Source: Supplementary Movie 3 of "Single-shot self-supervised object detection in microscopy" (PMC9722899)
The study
The authors develop LodeSTAR, a neural network that learns to locate microscopic objects from a single unlabelled image by using symmetries (translations, rotations, reflections). They test it on simulated images and on several experimental recordings.

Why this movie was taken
It is one of the tests on real cells. It shows human hepatocarcinoma-derived cells in culture, from the public Cell Tracking Challenge set Fluo-C2DL-Huh7 (fluorescence, 2D). The network was trained on one crop of one cell, then run on the whole time series. Grey to white is fluorescence; the paper does not say which marker is used. No treatment is described. Red circles, labelled "Detections", are drawn by the software at predicted cell positions; they are not part of the sample and do not outline cells. The supplement says the score map used for detection is also shown; how it is displayed is unsure from the two frames seen. The printed clock runs from 0.00 to 7.00 h in 29 frames, about 15 min apart if evenly spaced. No scale bar is visible.

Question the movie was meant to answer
How do the software's marks correspond to the cells over time, given that cells differ in shape and brightness?

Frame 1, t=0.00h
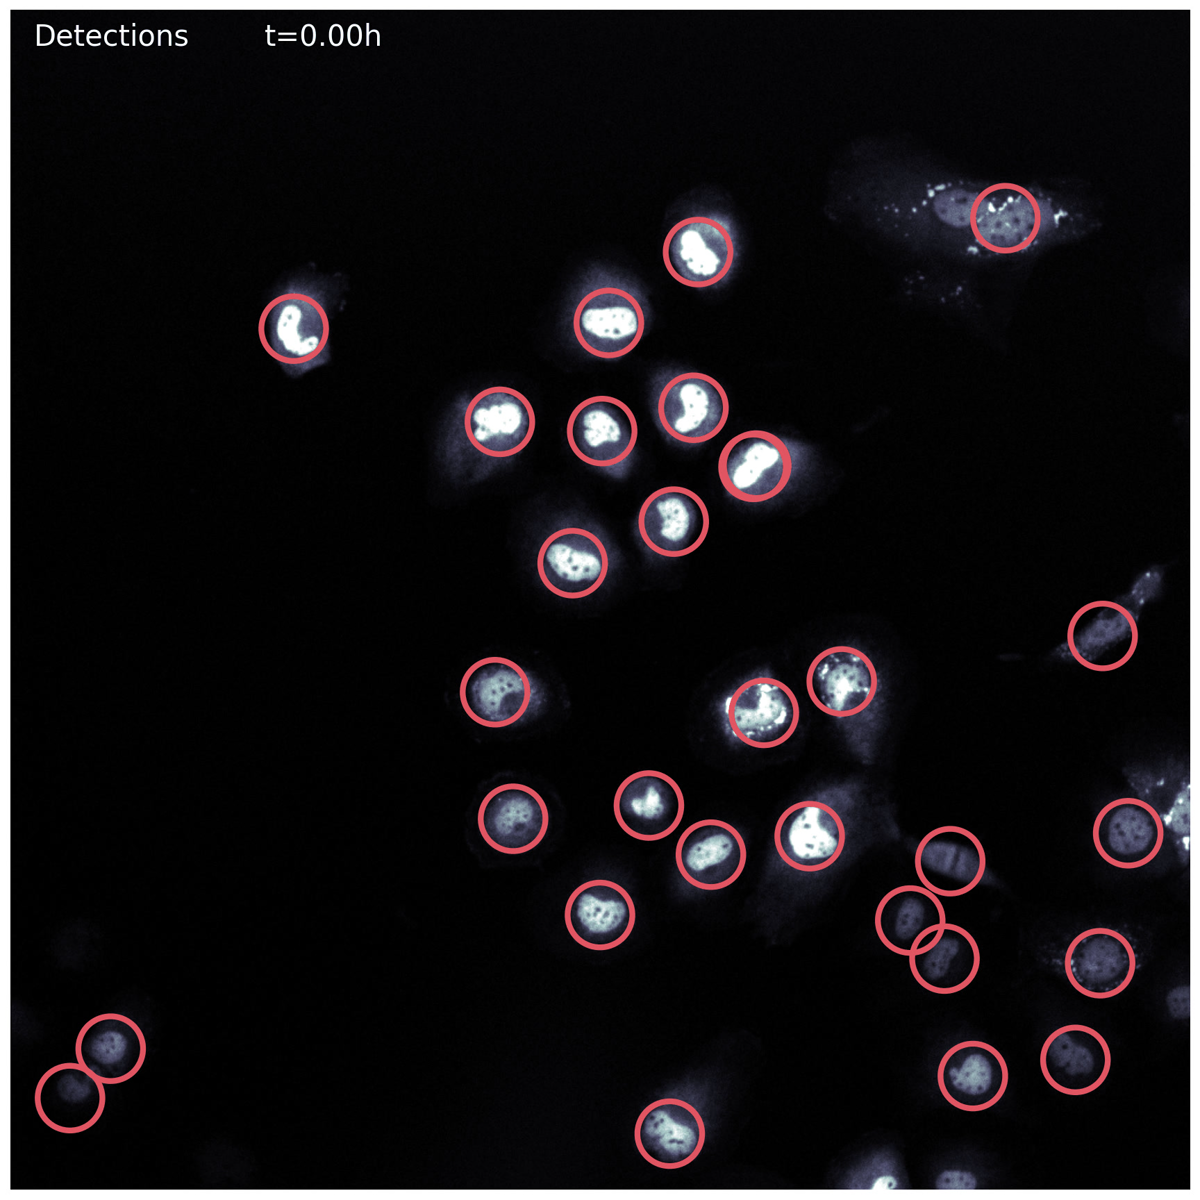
These are Huh7 cells, a human hepatocarcinoma line, growing as separate cells and loose clusters. The paper does not name the marker, but this dataset is described elsewhere as epifluorescence of YFP-TIA-1 (PMC10333123), an RNA-binding protein that shuttles between nucleus and cytoplasm and, under stress, gathers with stalled mRNAs in cytoplasmic stress granules (PMC4284772).

At the start, most cells hold the marker in the nucleoplasm, leaving dark holes that are probably nucleoli, and a faint haze shows the cytoplasm. Many nuclei are kidney-shaped, folded around a rounded, dim perinuclear region that may hold the centrosome and Golgi. Brightness varies greatly between cells, probably through unequal expression. Several cells carry bright puncta outside the nucleus: both central neighbours, the cell or cells around a pair of nuclei at the upper right and a dim cell beside them, the elongated cell at the right edge, and, more finely, a faint cell at the lower right. These fit stress granules, but one frame cannot exclude other aggregates or vesicles.

One dim, compact cell at the lower right has no nuclear outline; the marker fills it except for a straight dark band across its middle. This is very probably a metaphase plate, with condensed chromosomes excluding the marker.

The test is whether one-cell training copes with this diversity. Most nuclei, bright or faint, are marked once, but one of the paired nuclei and several cells at the field edge are unmarked, and one bright nucleus appears to be marked twice.

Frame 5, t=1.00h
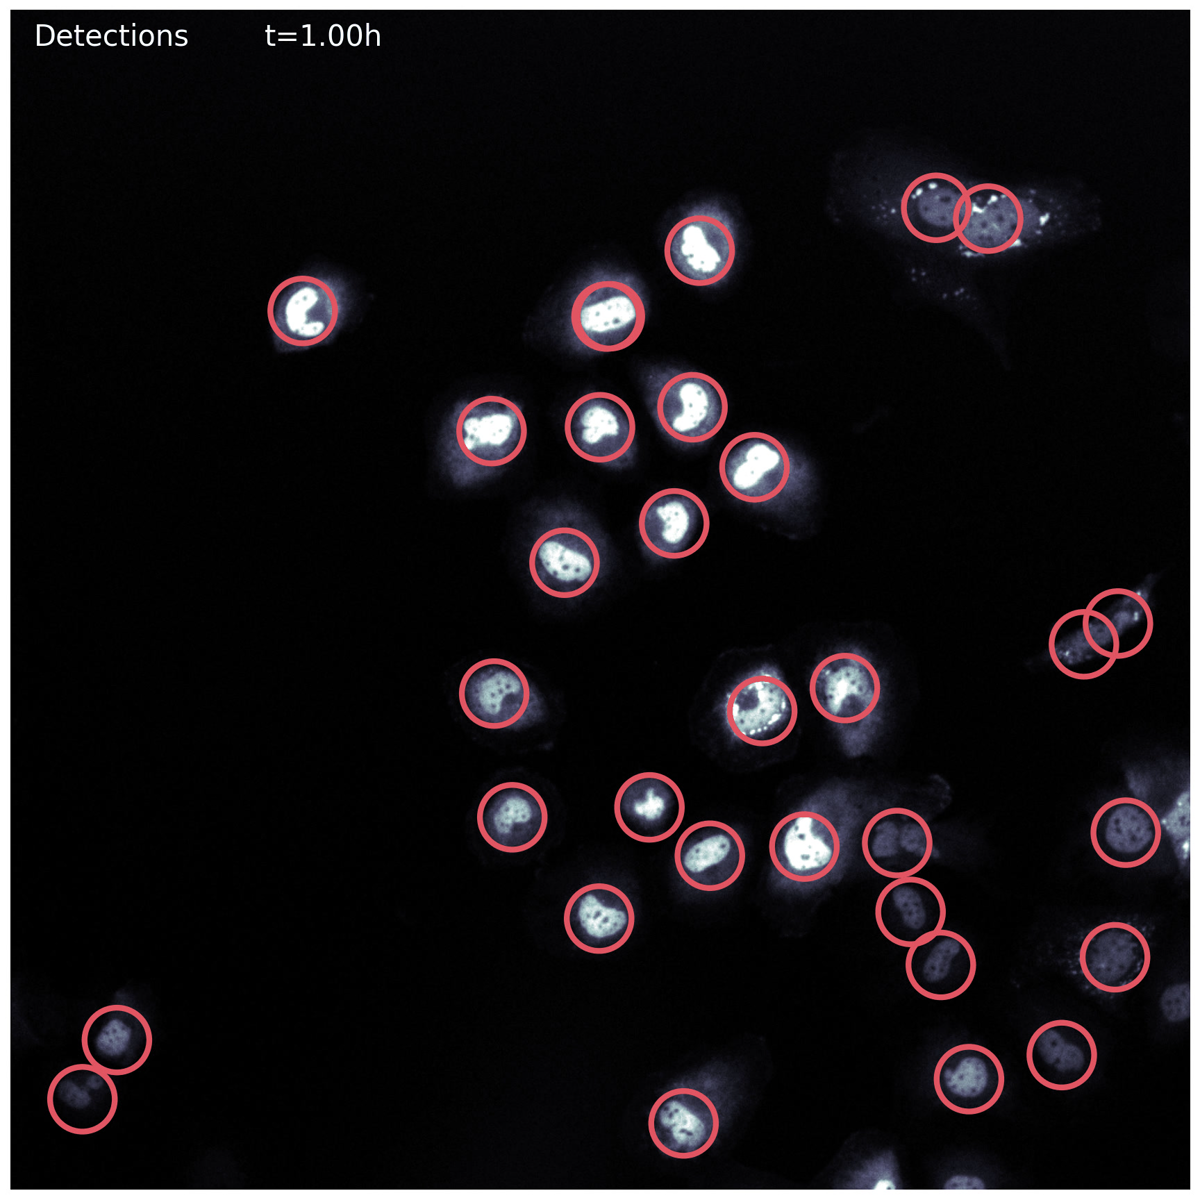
A cell divides and granules dissolve nearby. The dim cell with the dark band rounds up at 0.25 h with the band still across its middle; by 0.5 h the band is gone and two marker-rich bodies are joined by a narrower waist. The cell then spreads, and by 1 h two faint nuclei lie side by side with a dark gap, at least one with nucleolus-like holes. This sequence fits metaphase, chromosome separation and re-formation of daughter nuclei within about 45 min, with the marker re-entering them. The waist suggests cytokinesis, but anaphase falls between frames and no membrane between the daughters is resolved, so a binucleate outcome is not excluded.

In the two neighbouring central cells, the puncta shrink over the hour: the right-hand cell loses nearly all of them step by step, while the left-hand one keeps a smaller set, mostly along the lower nuclear rim. If these are stress granules, they are disassembling as mRNAs return to translation, which argues against inert aggregates. The cells at the upper right and the faint lower-right cell keep theirs, so recovery is not synchronous.

Most other nuclei barely move. Both paired nuclei are now marked, but the two new nuclei share one mark, and the elongated cell at right gains a second, perhaps for another nucleus.

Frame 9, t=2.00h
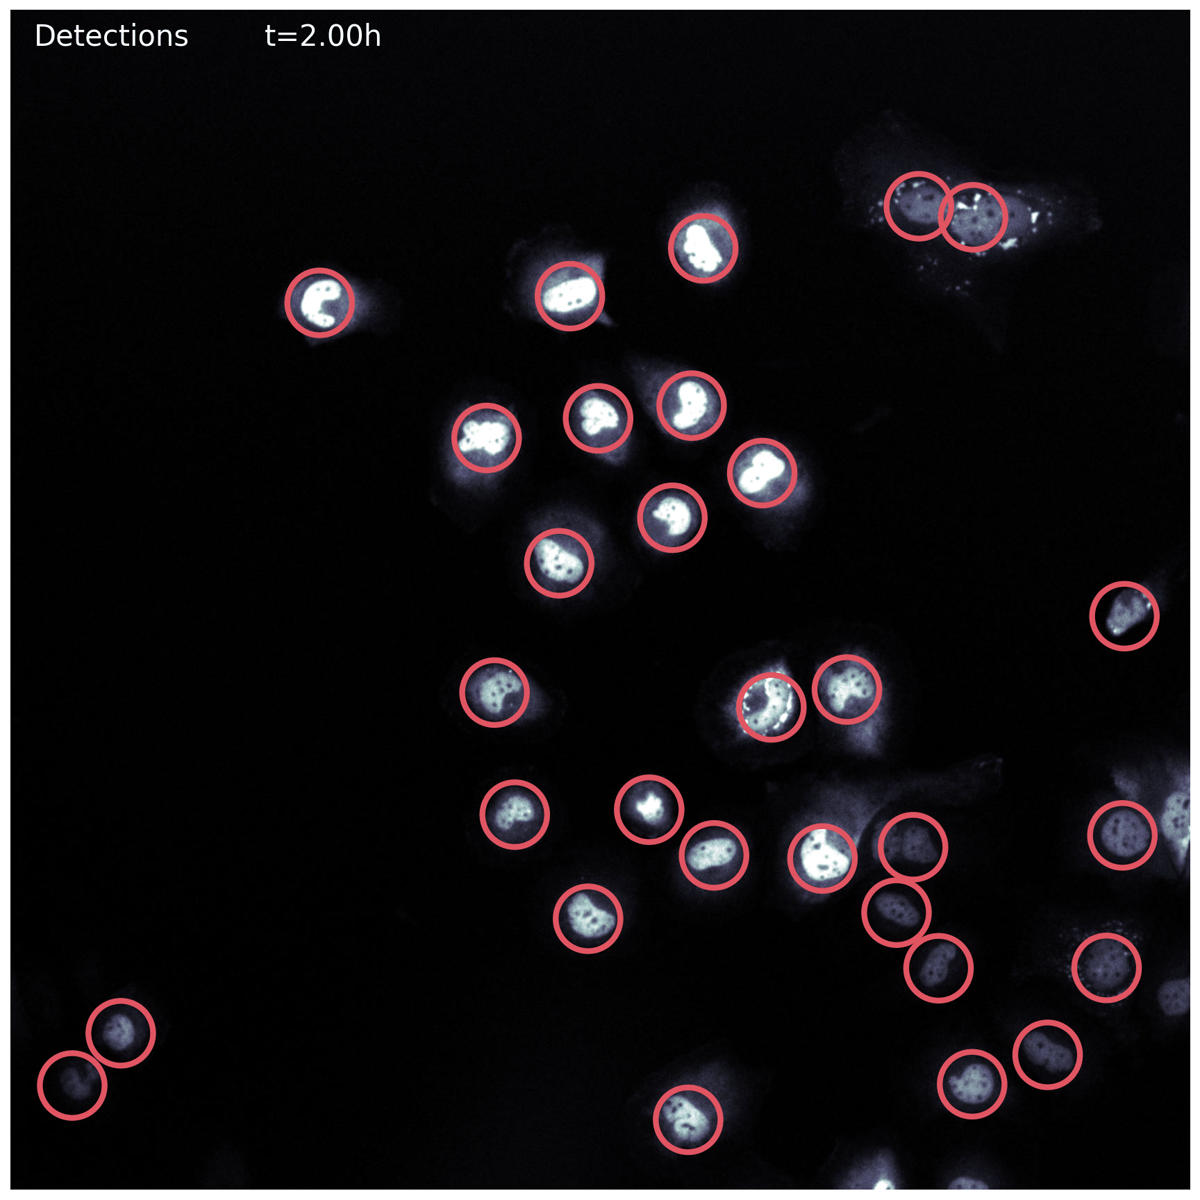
Over this hour some cells change shape and begin to move. The cell with the oblong nucleus at the top of the bright cluster shifts slowly, then faster after about 1.5 h, away from the puncta-bearing pair; it has a broad faint apron ahead and a thin tail behind by 2 h. This fits a leading edge pulling forward while the rear, probably still adherent, retracts. The elongated cell at the right edge stays stretched until about 1.75 h, then is compact and brighter by 2 h, probably because retraction thickens it. It shows one nucleus, so its flickering second mark was probably not a nucleus and may instead reflect the puncta at its ends.

The left central cell keeps its puncta, now spread around much of the nuclear rim, while its neighbour stays nearly clear. The earlier picture of dissolution therefore holds for only one cell; if these are stress granules, the left cell has not recovered.

The two daughter nuclei stay close, pressed together with only a thin dark line between them at 1.75 h. Each holds its own nucleolus-like holes, so they are two nuclei rather than one lobed nucleus. The mark shifts from their centre to the right-hand nucleus.

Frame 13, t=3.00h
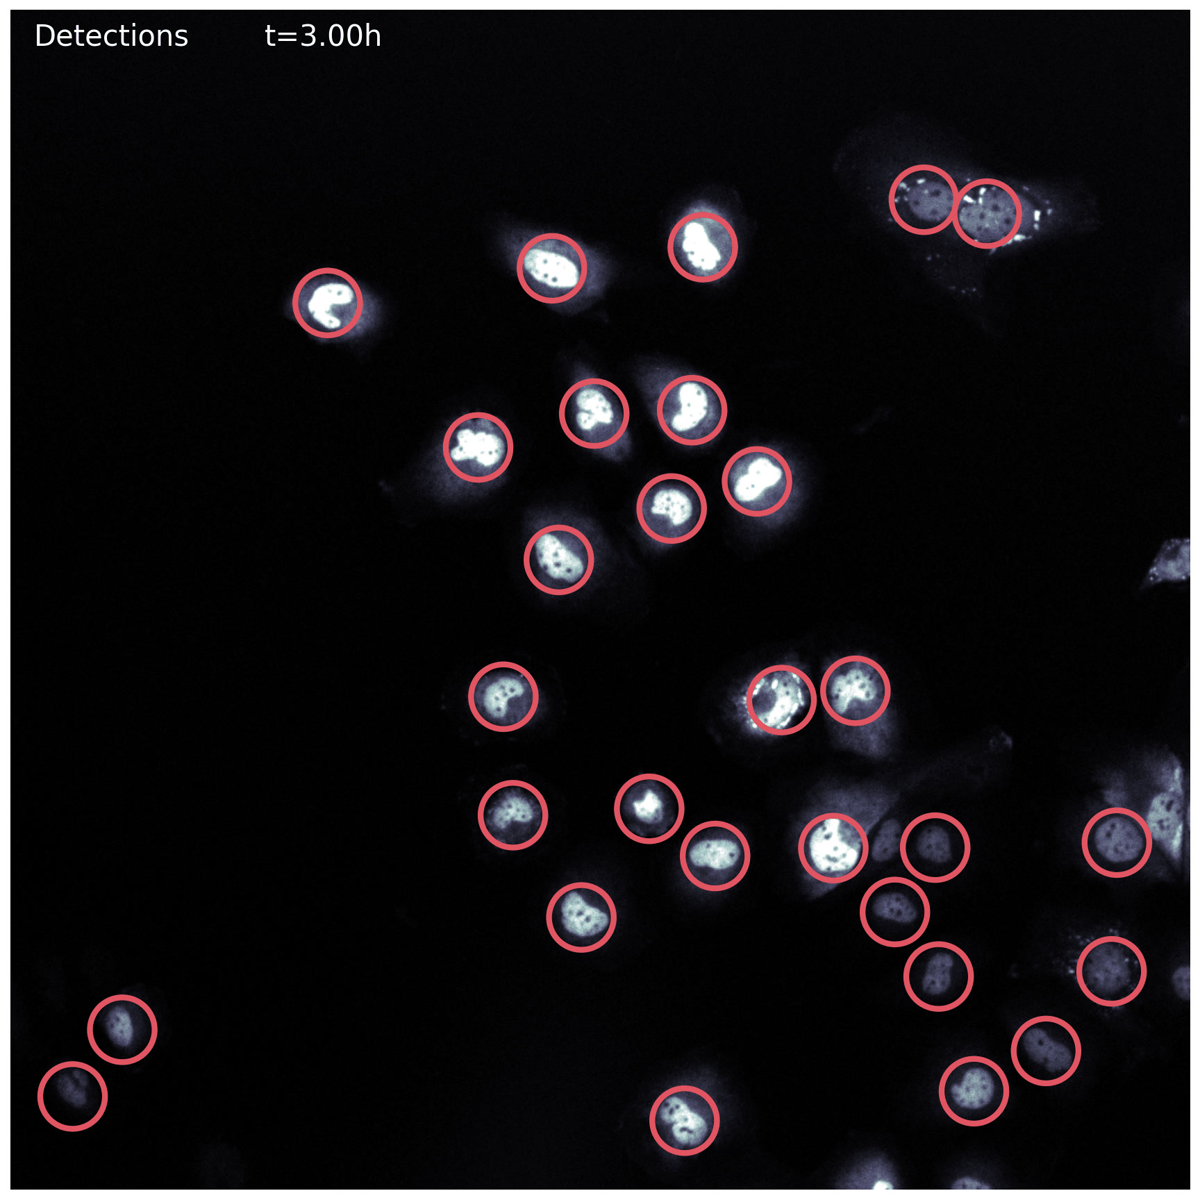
The two daughter nuclei move apart: the distance between their centres grows from less than one nuclear width at 1 h to clearly more than one by 3 h, and the gap is plain from 2.5 h. Separation after division fits two daughters spreading and migrating on their own, although no boundary between them is visible. The left-hand one lies against the cytoplasm of the bright cell; only the right-hand nucleus now carries a mark.

The left central cell keeps its puncta, which regroup around the dim perinuclear zone and reach further into the cytoplasm away from its clear neighbour. Such rearrangement fits mobile granules more than fixed deposits, and their persistence suggests a cell-specific state, perhaps stress. In the dim cell beside the upper-right pair, the fine puncta become fewer and fainter, while the pair keeps its brighter ones.

The cell with the oblong nucleus keeps migrating away from the cluster as its nucleus turns. Its thin tail is gone by 3 h, probably after rear adhesions released. The compact cell at the right edge migrates partly out of view and loses its mark.

A transient mark on faint cytoplasm below the clear central cell at 2.5 and 2.75 h, and a brief double mark on the punctate one, show that non-nuclear marker can mislead detection.

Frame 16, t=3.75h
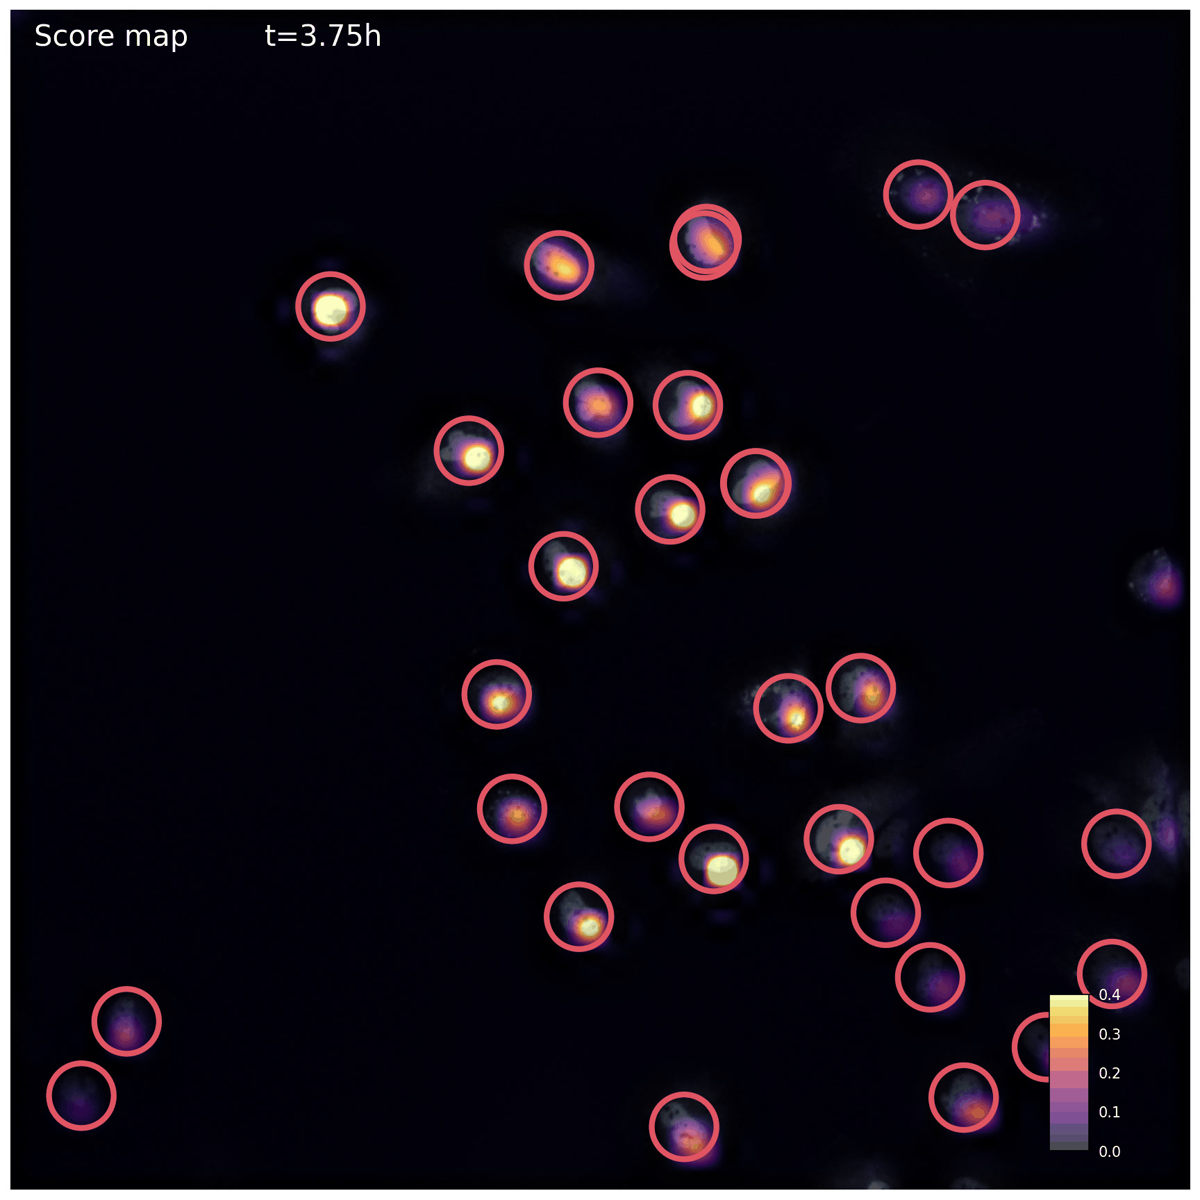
The cells are mostly holding their positions, with slow changes at a few sites. The right-hand daughter nucleus drifts steadily away from its partner, widening the gap. This favours two separate daughter cells over one binucleate cell, although no boundary is visible. The left central cell keeps its puncta, spread through the cytoplasm away from its neighbour at 3.5 h, so its granule-bearing state persists. The migrating cell with the oblong nucleus has nearly stalled, probably a pause as its adhesions reorganise. The compact cell at the right edge comes further into view and looks rounder, so its earlier exit was not sustained; it is still unmarked.

The fluorescence is dimmed as the score map fades in, so the apparent loss of marker is not biological. Scores are generally high over bright nuclei and low over faint ones, yet most faint nuclei remain marked. Peaks often sit to one side of the nucleus or in its indentation, so they measure detection evidence rather than marker distribution.

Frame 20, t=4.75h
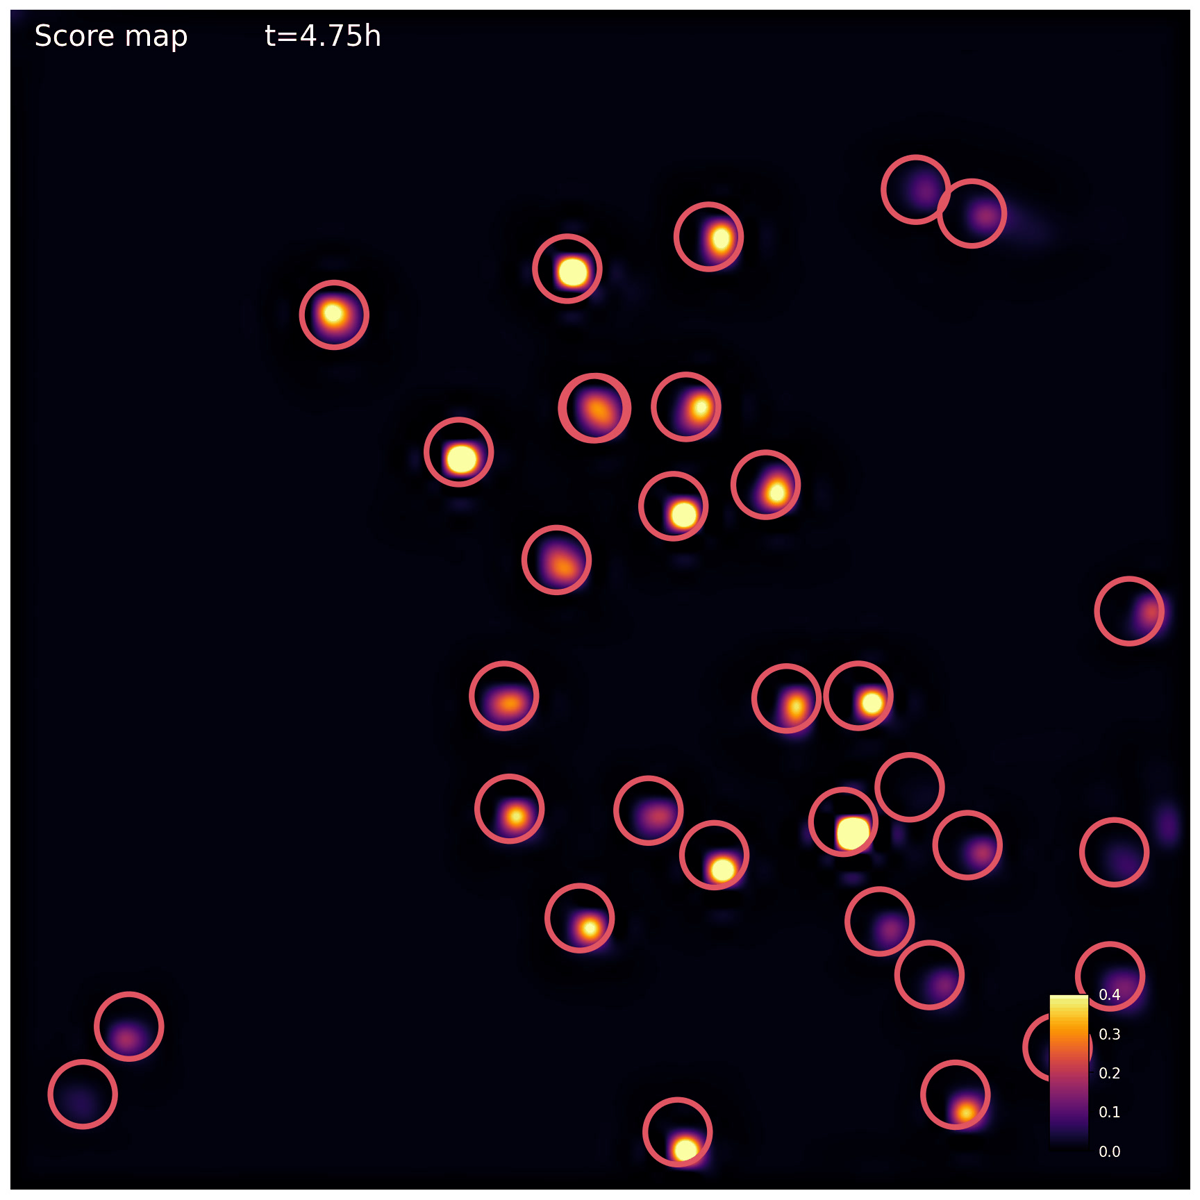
The cells mostly hold their ground, and only slow rearrangement continues; with fluorescence replaced by the score map, marker distribution and granules cannot be followed. The compact cell at the right edge shifts a little further into view and is marked from 4.00 h onward, so its earlier loss was due to the field edge rather than death or detachment. The right-hand daughter nucleus keeps drifting from the bright cell beside it. Its partner is marked at 4.00 h, then missed; the new low-score mark at 4.75 h lies further up and may be this nucleus or cytoplasm, so their separation cannot be measured. The migrating cell barely moves, slightly back toward the cluster, consistent with the stall. At 4.00 h it carries a double mark on its nucleus and a third, low-score mark where its trailing cytoplasm lay a frame earlier; the extra marks are gone by 4.50 h. Its score sharpens, perhaps because nuclear shape changed, but score is not marker level.

Most peaks are offset in the same direction, including over cells of different orientation, so the previous note's link to nuclear indentations probably reflects network bias, not anatomy.

